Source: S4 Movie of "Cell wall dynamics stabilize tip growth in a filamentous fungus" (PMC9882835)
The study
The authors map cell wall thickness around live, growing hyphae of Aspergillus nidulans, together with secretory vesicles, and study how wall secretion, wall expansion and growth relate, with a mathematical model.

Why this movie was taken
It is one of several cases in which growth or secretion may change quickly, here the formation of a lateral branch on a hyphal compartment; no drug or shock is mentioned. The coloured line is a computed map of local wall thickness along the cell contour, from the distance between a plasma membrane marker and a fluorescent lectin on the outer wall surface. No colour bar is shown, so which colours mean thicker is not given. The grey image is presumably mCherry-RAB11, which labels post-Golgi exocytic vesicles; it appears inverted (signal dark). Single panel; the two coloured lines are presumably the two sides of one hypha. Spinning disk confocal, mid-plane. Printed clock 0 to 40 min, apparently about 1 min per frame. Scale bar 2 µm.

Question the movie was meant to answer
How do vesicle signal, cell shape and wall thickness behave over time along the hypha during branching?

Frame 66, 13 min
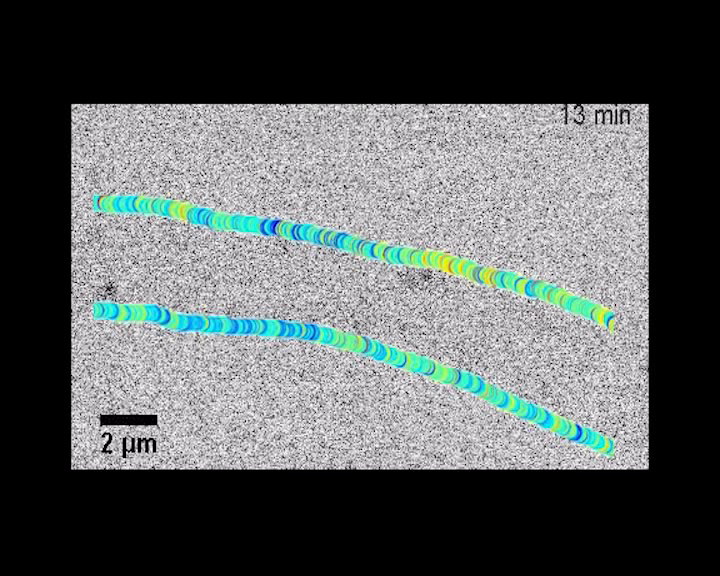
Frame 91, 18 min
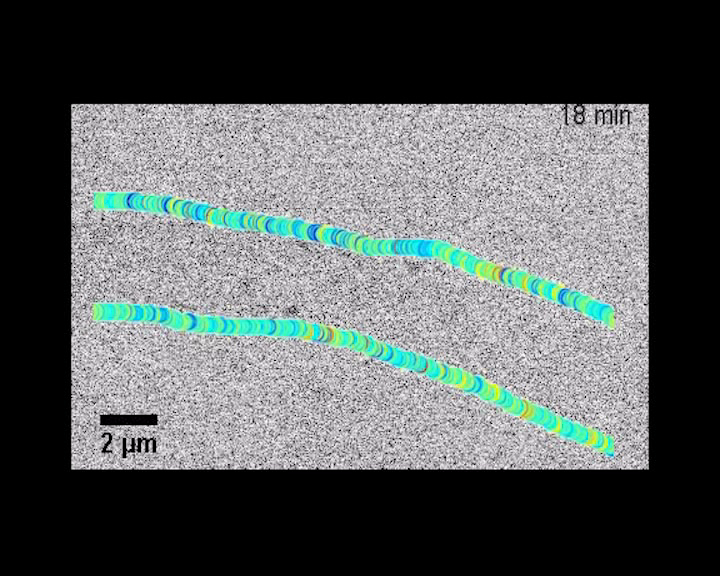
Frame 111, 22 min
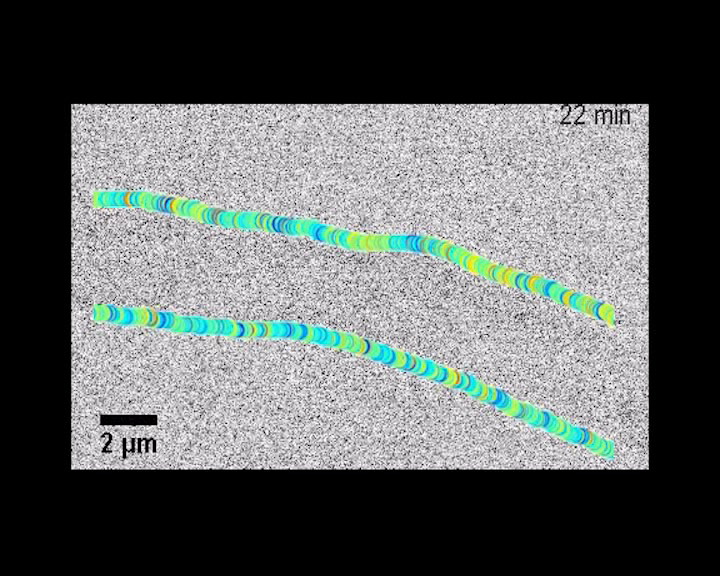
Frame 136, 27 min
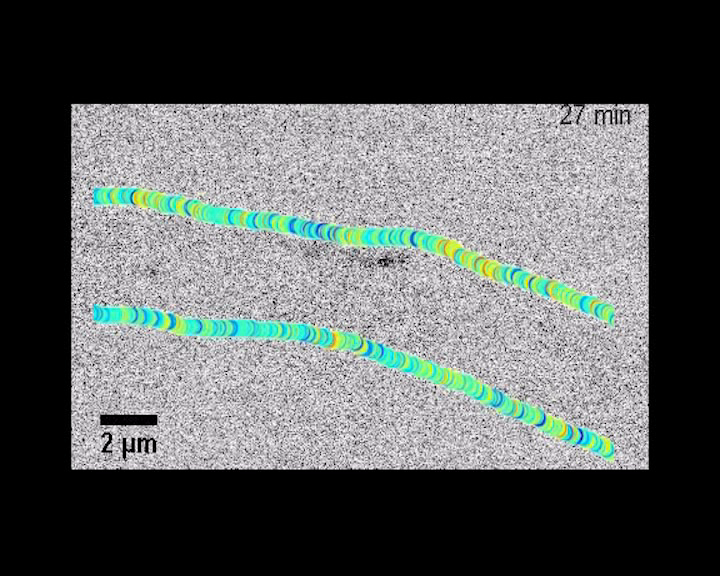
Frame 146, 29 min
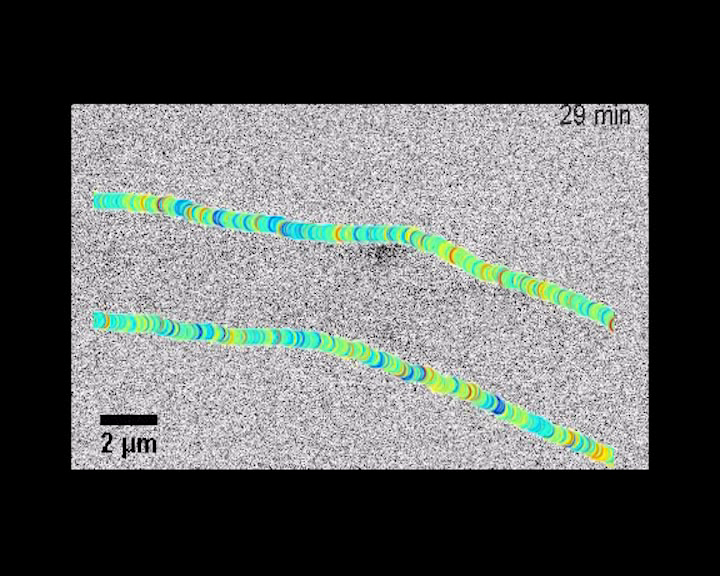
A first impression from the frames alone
The vesicle focus wanders along the flank and settles only when fast outgrowth starts, so the first place to yield does not become the tip. Seen: the presumed RAB11 cluster at 10 min lies just beyond mid-length, near where the flank first lifts. Later clusters (13, 16, then 24-26 min) form progressively toward the near side, about 2.5 µm in all by eye. From 27-30 min the cluster comes back roughly 1 µm and then stays with the apex until 40 min. The shoulder corner moves the same way by about 1.3 µm, more slowly, and the final apex lies between the first and the farthest vesicle positions. The first yielding place ends on the far slope. Known: in other walled cells, such as germinating fission yeast spores, polarity caps wander before stable outgrowth. Inference: the hypha may explore its flank with an unstable polarity site that is captured once expansion is fast enough, with shape or wall yielding feeding back on the site. The background mentions no wandering stage for branching.

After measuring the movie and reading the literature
Vesicle patch shifts before a branch forms
In one filmed fungal branch, the cluster of wall-building vesicles appeared at places up to about 3 µm apart along the cell side before strengthening where the tip formed, and the wall's first bulge was left on the slope; the source paper already says such patches shift before settling.

A lateral branch must choose a place on a wall that is not growing. In the one branch filmed here, that place is not fixed at the first visible sign. Vesicle signal marked by RAB11 first gathers about 12.9 µm along the measured flank at 10 min, lies near 12 µm at 13 min and 11.7 µm at 16 min, is undetected at 18-22 min, reappears weakly near 9.8 µm at 23-24 min, and is strong at 10.4-10.8 µm from 26-31 min, where it stays beneath the dome with some jitter. Counting only the time points that clear the opposite-flank control, the range is about 2.5 µm; with the marginal points it is 3.1 µm. Lengthwise drift is too small to explain either.

The shape part of the observation also holds. Wall first lifts near 12.4 µm, and that place ends on the far slope, 1.4 µm high, while wall at 10.0 µm reaches 2.9 µm.

Where does new outward movement occur? Up to 28 min it lay nearer to the patch than to the top of the existing bulge at 9 of 11 time points with a scored patch, and at 5 of 6 in a non-overlapping set across the movie. Much of the match is a shared slow trend: with that removed, the early correlation falls to 0.33. Nor do vesicles clearly lead. The later site began rising at 21 min, before the patch was detected there at 23, and summed frames show no faint patch in between. At the first site, patch and lifting begin together within one to three minutes.

The first reader inferred that fast expansion captures the site. The order seen does not favour this: the patch was strong and near its final place at 26-27 min, while bulge height was flat, and fast growth followed from 28 min. Slow local rise had already begun, so feedback in either direction remains possible and untested.

This is one cell, one plane, one frame a minute. Failure of one patch and birth of another fits as well as continuous wandering, and off-plane movement cannot be excluded. No other opened movie shows a flank branch.

The paper already states the core for this movie: patches 'fluctuated in intensity and position to eventually stabilize and promote branch emergence'. Fig 5B starts at visible emergence, and the branching passages read in the model supplement have no position along the flank. S6A Fig, the most relevant plot, could not be opened. What may be left is modest: deformation starts before the site settles, in 1 of 1 branch.

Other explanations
1. Two separate patches, one at 10-17 min that fails and one from 23 min that becomes the branch (about 45%; a sub-form of the main explanation). FOR: no patch at 18-22 min, even in summed frames. AGAINST: new wall movement in the gap lies between them, at 11.3-10.8 µm. True continuous wandering is not shown.
2. Wall yields first at the later site and vesicles gather there (about 25%). FOR: local rise from 21 min, before detection at 23. AGAINST: detection is weak and single-plane, and the rise may be the spreading edge of the first bulge; at the first site there is no such lead.
3. Sideways movement of one patch in and out of plane (about 20%). Not excludable from one plane.
4. Early spots are Golgi or TGN bodies crossing the plane (about 15% for the series, about 35% for the round 10 min spot alone). FOR: similar isolated spots at 3, 13 and 14 min elsewhere. AGAINST: ordered recurrence at 0.65-0.8 µm depth where the wall lifts.
5. Drift, contour error or noise (under 5%): opposite wall fixed, opposite flank mostly quiet.

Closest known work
Nearest: PMC9882835 (opened, passages): same movie; patches fluctuate in position, then stabilise and promote emergence. Left as new: in 1 branch, visible bulging begins before the site settles and the first-lifted wall is left on the slope; new wall movement lies nearer to the current patch than to the existing bulge.
PMC3265482 (opened, passages): Neurospora BNI-1 is recruited at lateral branch initiation, BUD-6 and SPA-2 later; BNI-1 clusters relocate before the Spitzenkörper moves and the tip turns. No wandering along a flank in the passages read.
PMC8304394 (opened, passages): Arp1 shifts to a new branching site before growth in Colletotrichum. No wandering described there.
PMC12387980 (opened, passages): endocytic cap to collar during Neurospora branching; different marker and question.
PMC6613077, PMC5790295, PMC7872284 (search openings only): off-centre Spitzenkörper at obstacles; wall-polarity mechanical feedback in yeast mating.
The fission yeast spore study of wandering caps was searched for and not found; it is a lead from memory only.

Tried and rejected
A check and part of a check failed on contour gaps and were replaced by a check. Contours at 10, 12, 22, 36 and 39 min were repaired or replaced by neighbours. Image-x was replaced by flank coordinates. Lengthwise slip tested and rejected. The Spearman 0.81 of a check is dropped as evidence, because its windows overlap and share a trend; the test against the existing bulge replaces it. The claim that vesicles lead the wall is withdrawn, because the later site rose before the patch was detected. A search for faint signal in the 18-22 min gap found none. The opposite wall moved about 0.6 µm over the movie; not pursued.

